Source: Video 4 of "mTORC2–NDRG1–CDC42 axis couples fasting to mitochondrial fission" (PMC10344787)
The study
The authors ask how fasting and lipid supply affect signalling through the kinase complex mTORC2, and whether this signalling influences mitochondrial shape, dynamics and respiration. They use mouse liver and cultured cells.

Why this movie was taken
It is one of three live-imaging conditions to be compared: control siRNA, siRNA against Rictor (a component of mTORC2; this movie, labelled siRictor), and siRNA against Dnm1l (which encodes the fission protein DRP1). The cells are NIH3T3 mouse fibroblasts, kept in serum-free medium for 30 min with MitoTracker Green, then imaged in phenol-red-free medium. Green is MitoTracker, marking mitochondria; no other structure is labelled. Single panel, single confocal planes, 63x objective. The methods give one frame per 13 s for single-channel imaging (27 s for dual-channel), over 10 min; the 23 frames here do not settle the exact interval or length, and no clock is printed. No scale bar is visible in the frames seen. A thin yellow box marks a region; its purpose is not stated, but it is probably the area enlarged in the figure.

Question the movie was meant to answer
How do mitochondria behave over time in Rictor-silenced cells, and how often do they divide or fuse?

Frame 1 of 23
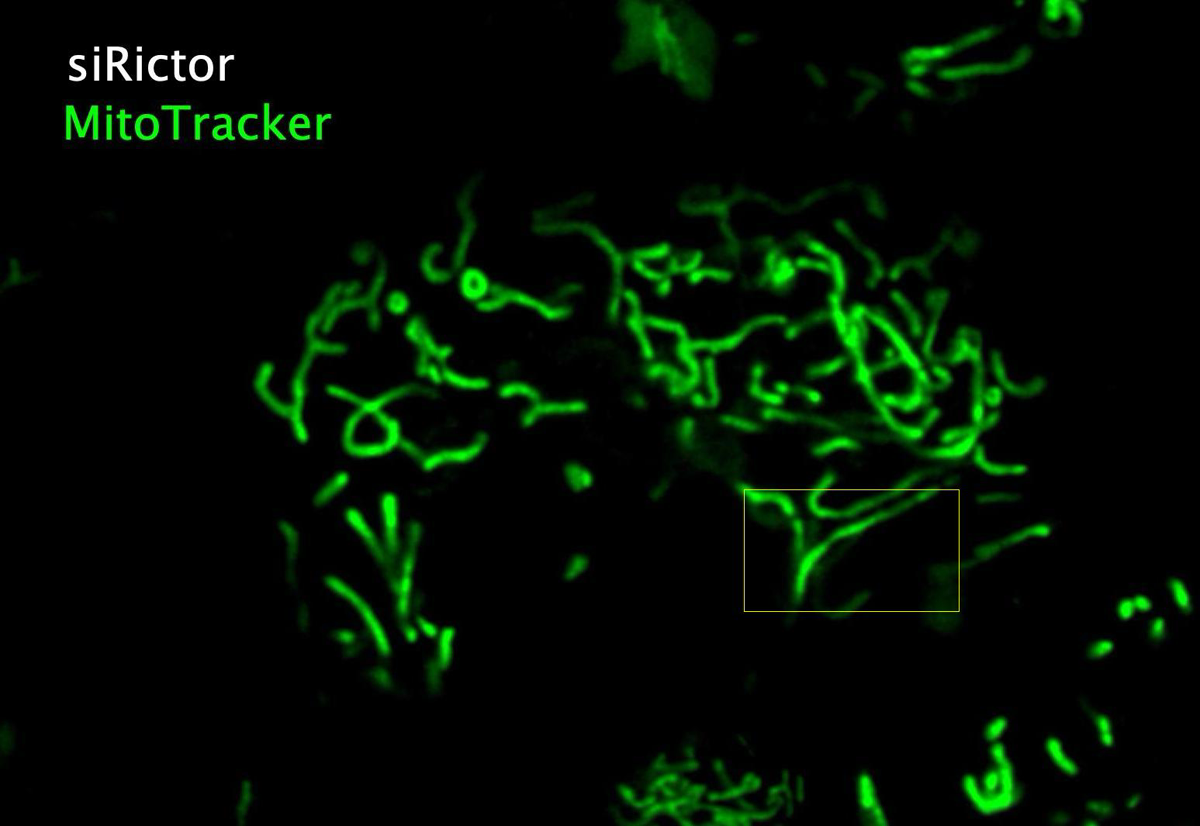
These fibroblasts carry their mitochondria as a dynamic population of tubules, pulled along microtubules and remodelled by opposing reactions. Mitofusins join outer membranes and OPA1 joins inner membranes, while DRP1 assembles on the outer membrane, often where ER and actin have already narrowed the tubule, and constricts it until it divides. The balance sets tubule length and how readily contents mix. mTORC2, which needs Rictor, phosphorylates AGC kinases such as AKT and SGK; silencing Rictor tests whether that signalling feeds into this balance during short serum withdrawal.

At the start, the mitochondria in the central cell or cells are mostly long, smooth and curved, with branch points, a loop and a few small rings, alongside shorter rods. In the boxed region, tubules converge into a Y, either a true junction or two mitochondria lying against each other. Mitochondria at the lower right look much shorter, so morphology varies across the field, although a single confocal plane also cuts tubules that dip out of focus into apparent fragments. Long tubules would fit reduced division, but also increased fusion, and one frame without the control gives no rates. MitoTracker Green reports mainly mitochondrial mass and shape, so its brightness says little about respiration.

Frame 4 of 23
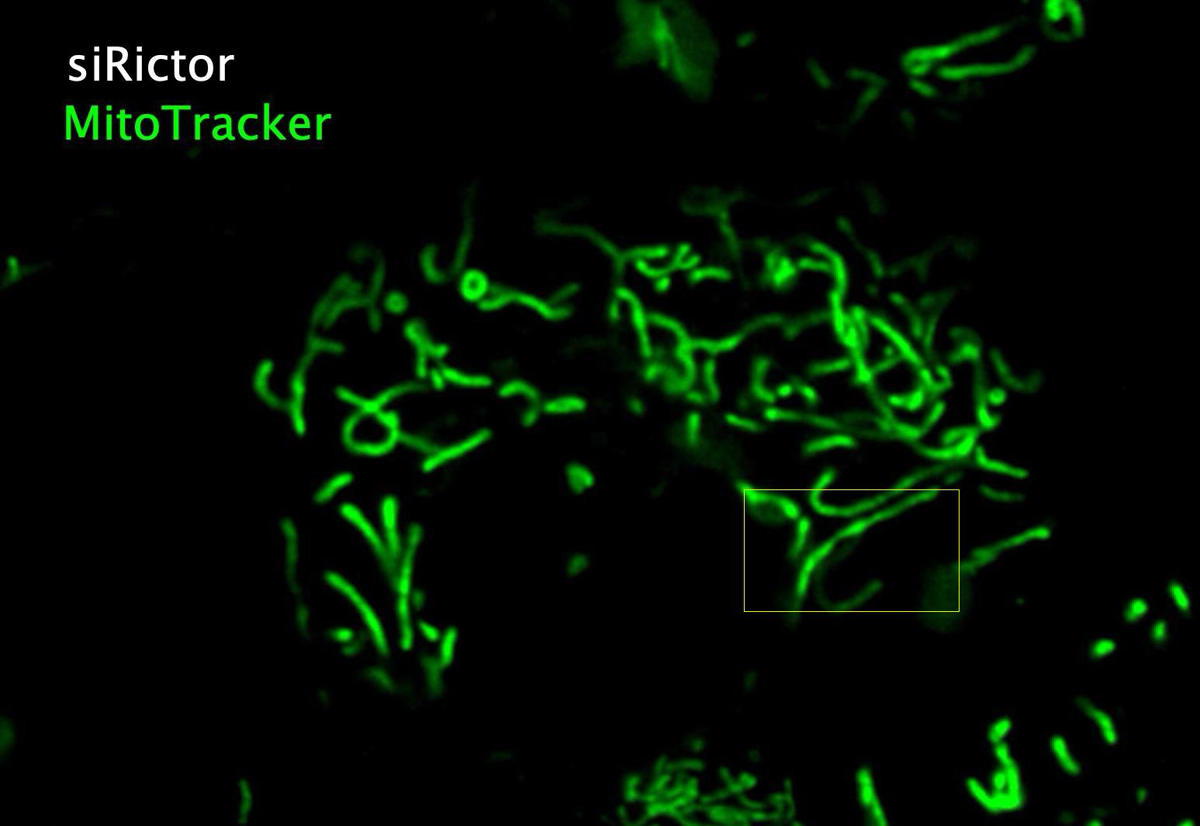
Division may be under way in this Rictor-silenced cell, but it is not complete. The left arm of the boxed Y carries a dim waist that is already there in frame 1, and by frames 3–4 this looks like a narrow gap between two bright ends. The waist itself loses no signal: it stays at about a third of the upper piece's brightness and rises slightly in frame 4. The gap stands out mainly because the lower piece brightens, probably by coming into the plane, and a thin bridge may still join the two. DRP1 constricts mitochondria at such waists, although neither DRP1 nor ER is labelled. The lower piece still lies against the long tubule, so whether the Y was ever a fused junction stays open.

A branched mitochondrion left of the cell centre also dims at one joint, losing about a third of its signal there, which is suggestive rather than convincing. The central tubules and the ring persist while bending slightly. The upper network fades as a lower hooked tubule appears in the box, so the optical plane is probably moving through the cell. A constriction shows at most that the machinery may be acting, not how its rate compares with control.

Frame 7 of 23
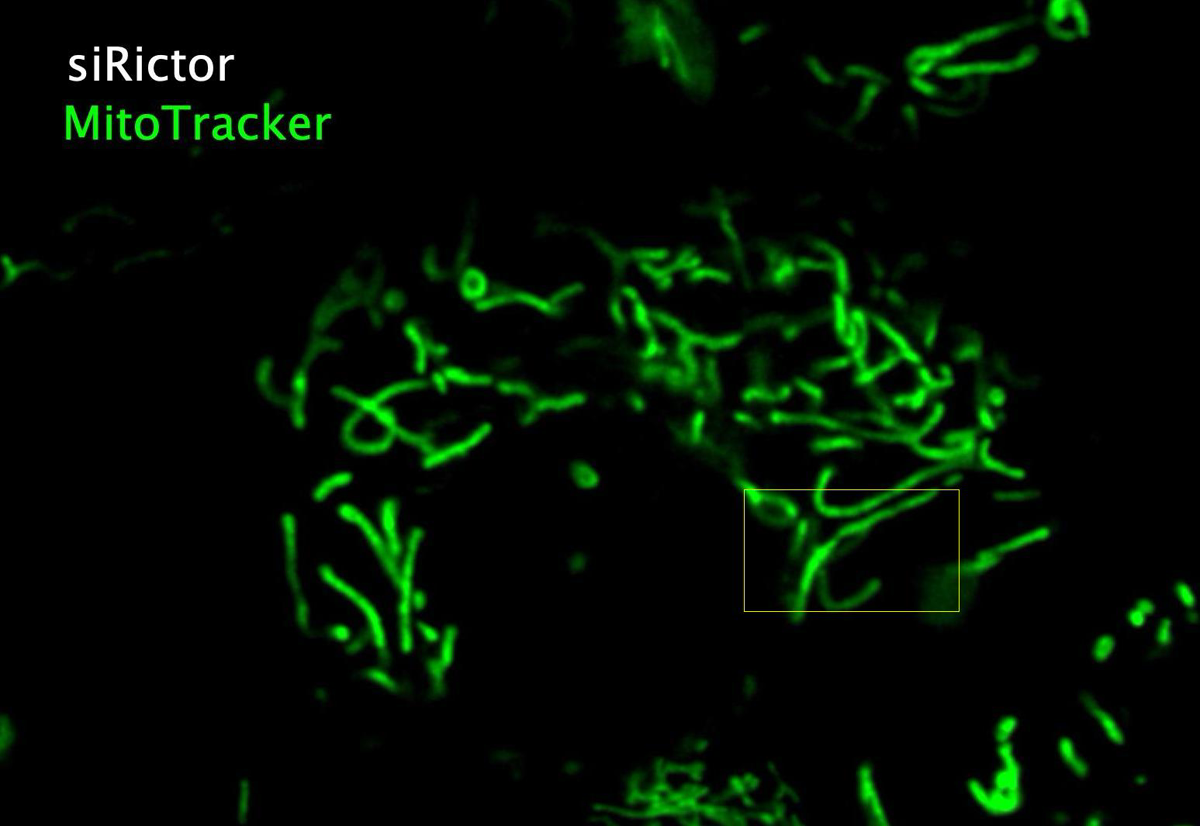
The candidate division in the boxed region shows its clearest gap now, in frames 5–6, when the waist falls to about a seventh of the brightness of the pieces beside it. By frame 7 some haze is back between the ends, at about a third. This strengthens the case for scission only partly, because a bridge moving in and out of the plane would do the same. The lower piece dims and stays beside the long tubule, probably tilting out of focus. The upper piece shows a clearer rim around a dim centre; its lower limb was already faintly there at the start, so this is probably a curled tubule coming into the plane rather than a mitochondrion swelling after division.

Joining is also possible. Left of the nucleus-like dark area's upper edge, a rod and the curved, branched mitochondrion beside it, separate in frame 4, meet tip to tip by frames 6–7, although the junction stays dimmer than the rod. Mitofusin-mediated fusion would do this, but so would end-to-end contact, since one matrix-wide label cannot show content mixing. The upper limb of the nearby loop also comes into focus and approaches a small oblique bead at the rod's other end, with a dark seam still between them. The central tubules mostly persist while the upper network goes on fading with depth.

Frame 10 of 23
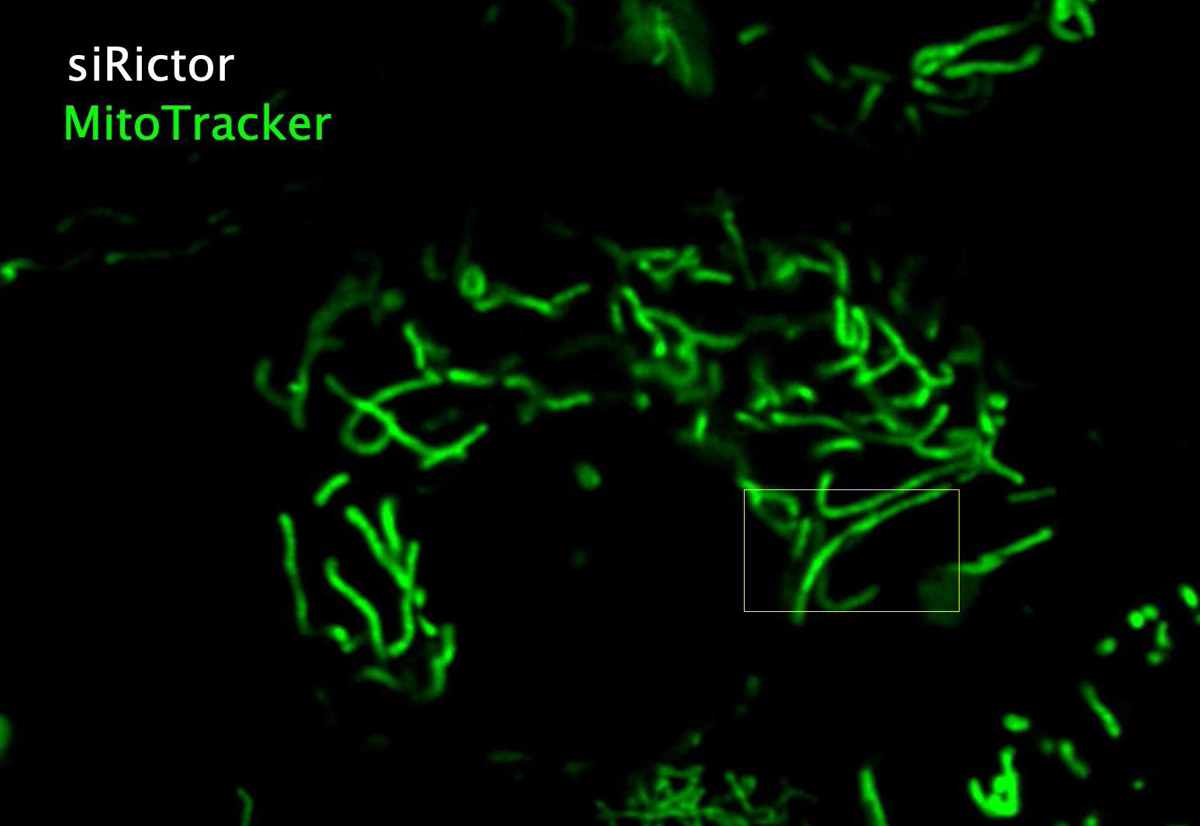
The silenced cell's mitochondria keep making and breaking contacts. Left of the dark area, a small bead changes partner: it lay against a rod through frame 8, then by frame 10 it abuts the upper limb of the loop, and a dark gap has opened on the rod's side. A short fission-then-fusion exchange would look like this, but so would a separate organelle being handed between neighbours, partly helped by the limb coming into focus. The same rod's other end is losing its earlier tip contact with the branched mitochondrion, which weakens that fusion candidate. Lower down, two tubules beside the dark area bend their tips together into a U at frames 9–10, with a dimmer seam between them. At the cell's right edge above the box, a short curved mitochondrion meets the network by frame 10, where docking or overlap would look the same as fusion.

In the boxed region the two candidate products remain distinct. The upper one now shows a thin, wider rim around a dark centre, favouring a curled tubule over a swollen mitochondrion, and the lower one is a clear rod.

Among the short mitochondria at lower right, a bead joined to a larger body by a narrow neck comes free: the neck dims over frames 8–9 and is black at 10, when the bead rotates. This is the cleanest separation so far, by DRP1-dependent scission or the parting of two touching organelles.

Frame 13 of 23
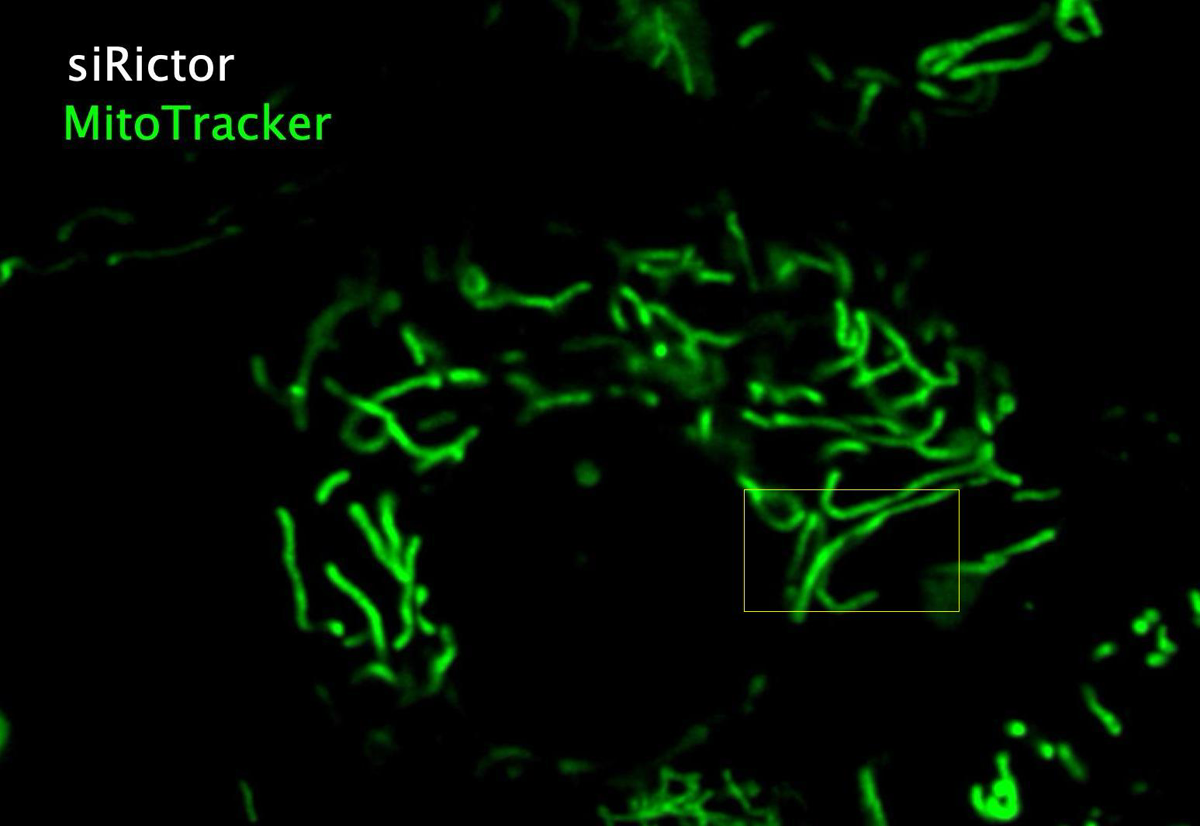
The two pieces in the boxed region are meeting again, as expected if division and fusion machinery act on the same mitochondria. The curled upper piece opens into a clearer loop, its free end closes on the upper tip of the lower rod, and contact is fullest at frame 12; by frame 13 a dimmer seam lies between them. That looks more like docking than completed mitofusin-driven fusion, and contact alone would not show that membranes or matrix have joined. The lower rod also shows more of its length beside the long tubule, and a faint limb turns down from its tip toward the lower hooked tubule. Part of its earlier shortness was therefore depth, which weakens the case for scission because a hidden bridge is harder to exclude.

Left of the nucleus-like dark area, the two tubules whose tips had bent together into a U end separately again by frame 13. They were apart before they met and their seam never filled, so the parting of touching tips is likelier than scission. The rod and branched mitochondrion above them, in tip contact earlier, are also separate now. The bead stays with the loop's upper limb. The central tubules mostly persist, while those of the upper network continue to dim as the plane shifts.

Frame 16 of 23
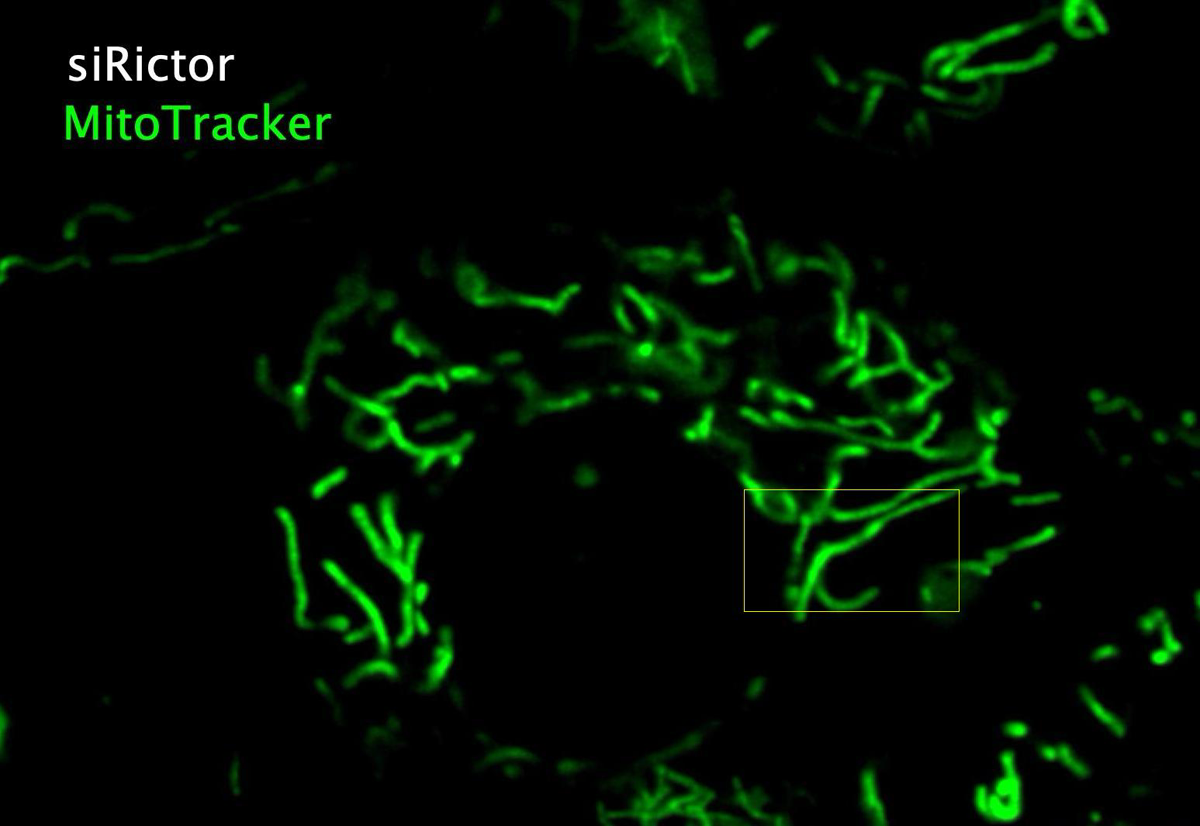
The mitochondria around the boxed region are making new contacts, so the exchange there currently runs toward joining. The loop draws back from the rod at frame 14, then runs into the rod's tip at frame 15, when a short bridge also reaches the bend of the upper hooked tubule. By frame 16 the rod and hook still look connected, while a dim stretch has returned between loop and rod, so that contact was probably brief docking. Just above the box, the upper hook's free end and a short curved mitochondrion, clearly apart at frame 13, close tip to tip and are linked by a dim neck at frame 16. The ends approach each other in focus, so mitofusin tethering is plausible, but the neck reaches only about a quarter of the tubules' brightness and continuity is unproven.

The lower rod meanwhile looks thinner and beaded, either from constrictions or from tilting out of the plane; no new break is clear. The bead left of the dark area stays attached to the loop's upper limb, which now bends into a wave. The long tubule that once linked the two halves of the upper network has faded gradually from view, as movement in depth would produce. The cell therefore keeps fusion-like contacts active without a clear network-wide change.

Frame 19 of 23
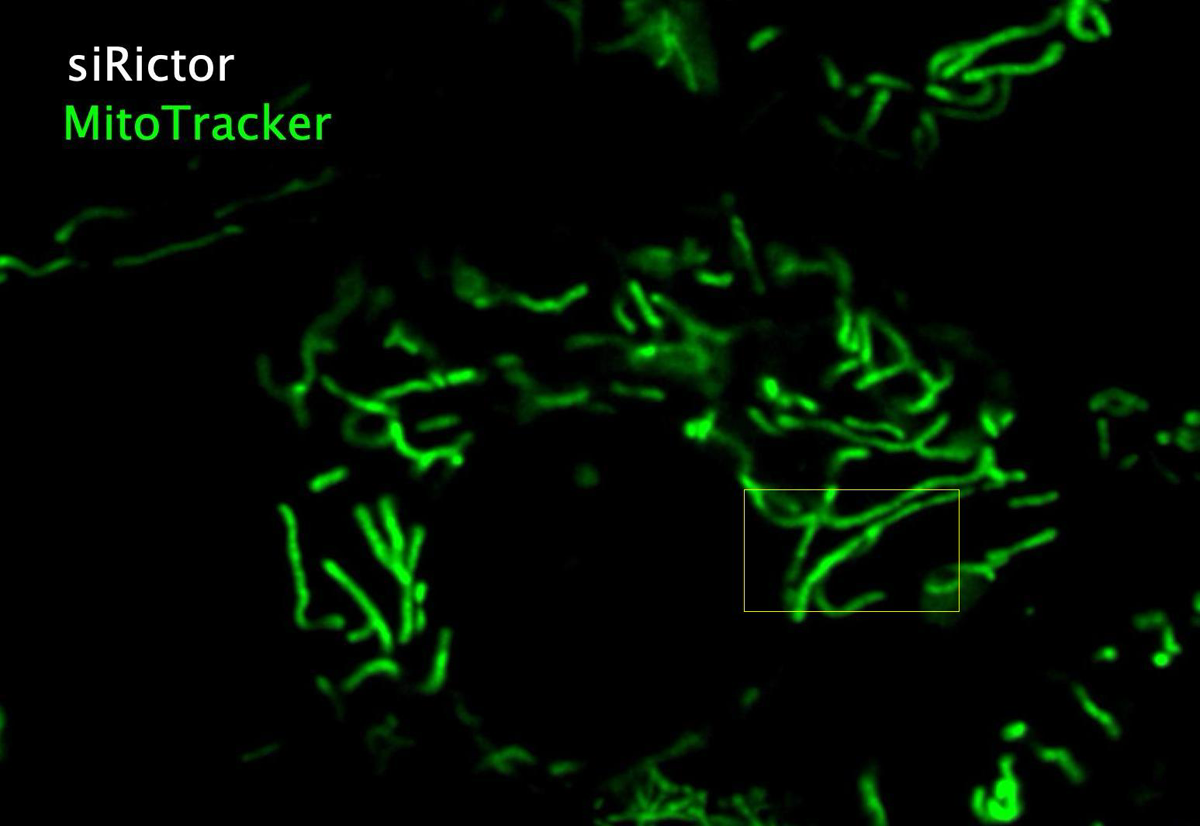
The loop and rod in the boxed region have made a second, firmer contact, which strengthens the case that mitochondria in this Rictor-silenced cell can still fuse. At frame 17 the loop lies apart from the rod, so the earlier link was probably brief docking. By frame 18 its upper limb has faded and its lower limb runs into the meeting point of the rod and hook, with no dim seam there at frames 18–19. Mitofusin tethering and OPA1-driven inner-membrane joining would explain this, though crossing or touching tubules remain possible. Elsewhere, mitochondria that look fused in a confocal image have been found not to mix a matrix protein freely (PMC3981180). The rod shows no break, so its beading has not led to division. The tip-to-tip link above the box does not consolidate: its neck is brightest at frame 17 and dims over the next two frames.

Above the nucleus-like dark area, a hairpin mitochondrion becomes two separate rods at frames 17–18. Its bend had been fading gradually along with the rest of the upper network, and the shorter rod's curved end shows again at frame 19, so the bend leaving the focal plane is likelier than scission. Left of the dark area, the bead is now about equally linked to the loop's limb and to its former rod. Joining and possible division remain local.

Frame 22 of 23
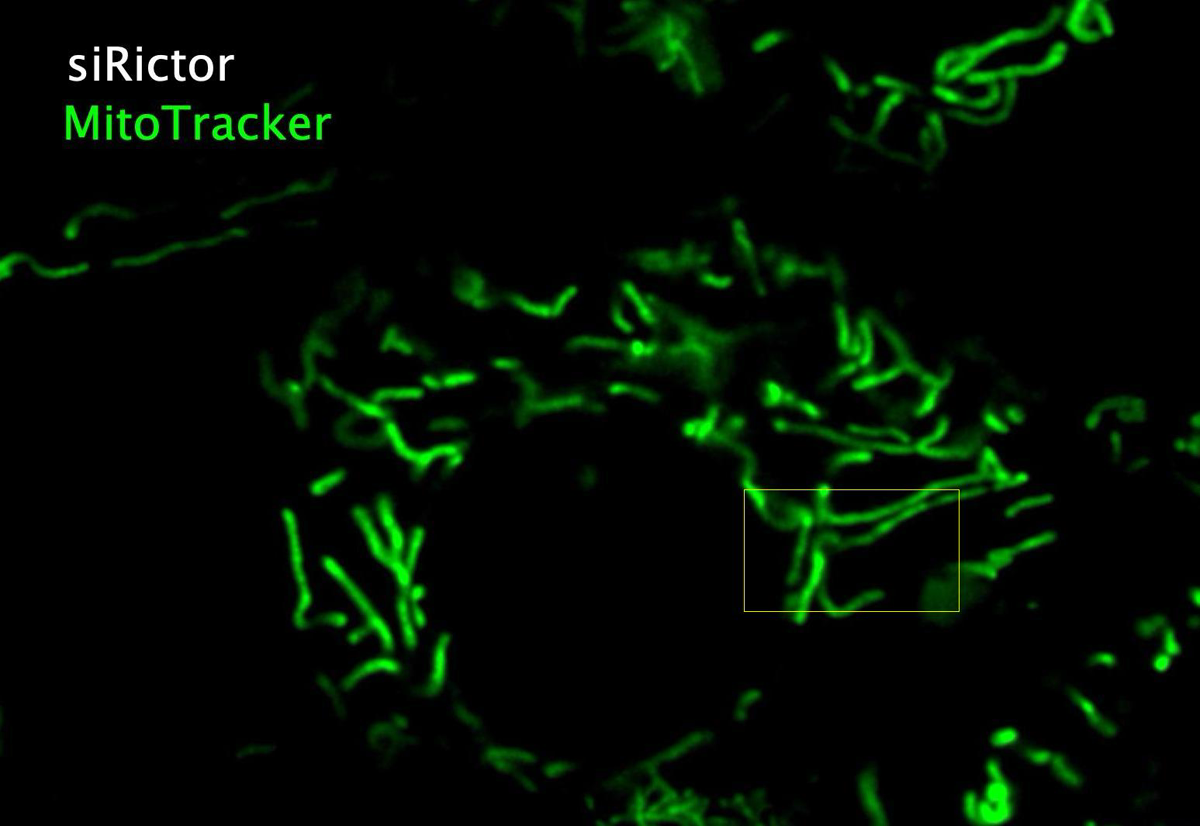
Mitochondria around the boxed region now swing toward separation, which shows that several recent joins were reversible contacts or short-lived fusions. The rod and upper hooked tubule, linked since about frame 15, part by frame 21, leaving a narrow dark gap. The loop stays attached to the rod's upper end, so this contact remains the better fusion candidate. Above the box, the neck between the hook and short curved mitochondrion, already dimming, is almost gone by frame 22, which argues against stable fusion. Fusion followed within a minute by division, "kiss-and-run", is known in other cells (PMC3359327), but one matrix label cannot distinguish it from docking.

The long tubule of the former Y bends sharply at frame 21 and is thinner at the bend in frame 22, next to the hook's lower end. DRP1 could be constricting it there, but a dip out of focus is equally possible.

Left of the dark area, the bead goes back to its first partner. It leaves the loop's upper limb at frames 20–21, and a dark gap opens to about a fifth of the brightness of either end while the bead stays against the rod. Both ends are sharp and in focus, so this separation is real, whether by scission or by release of a docked organelle.

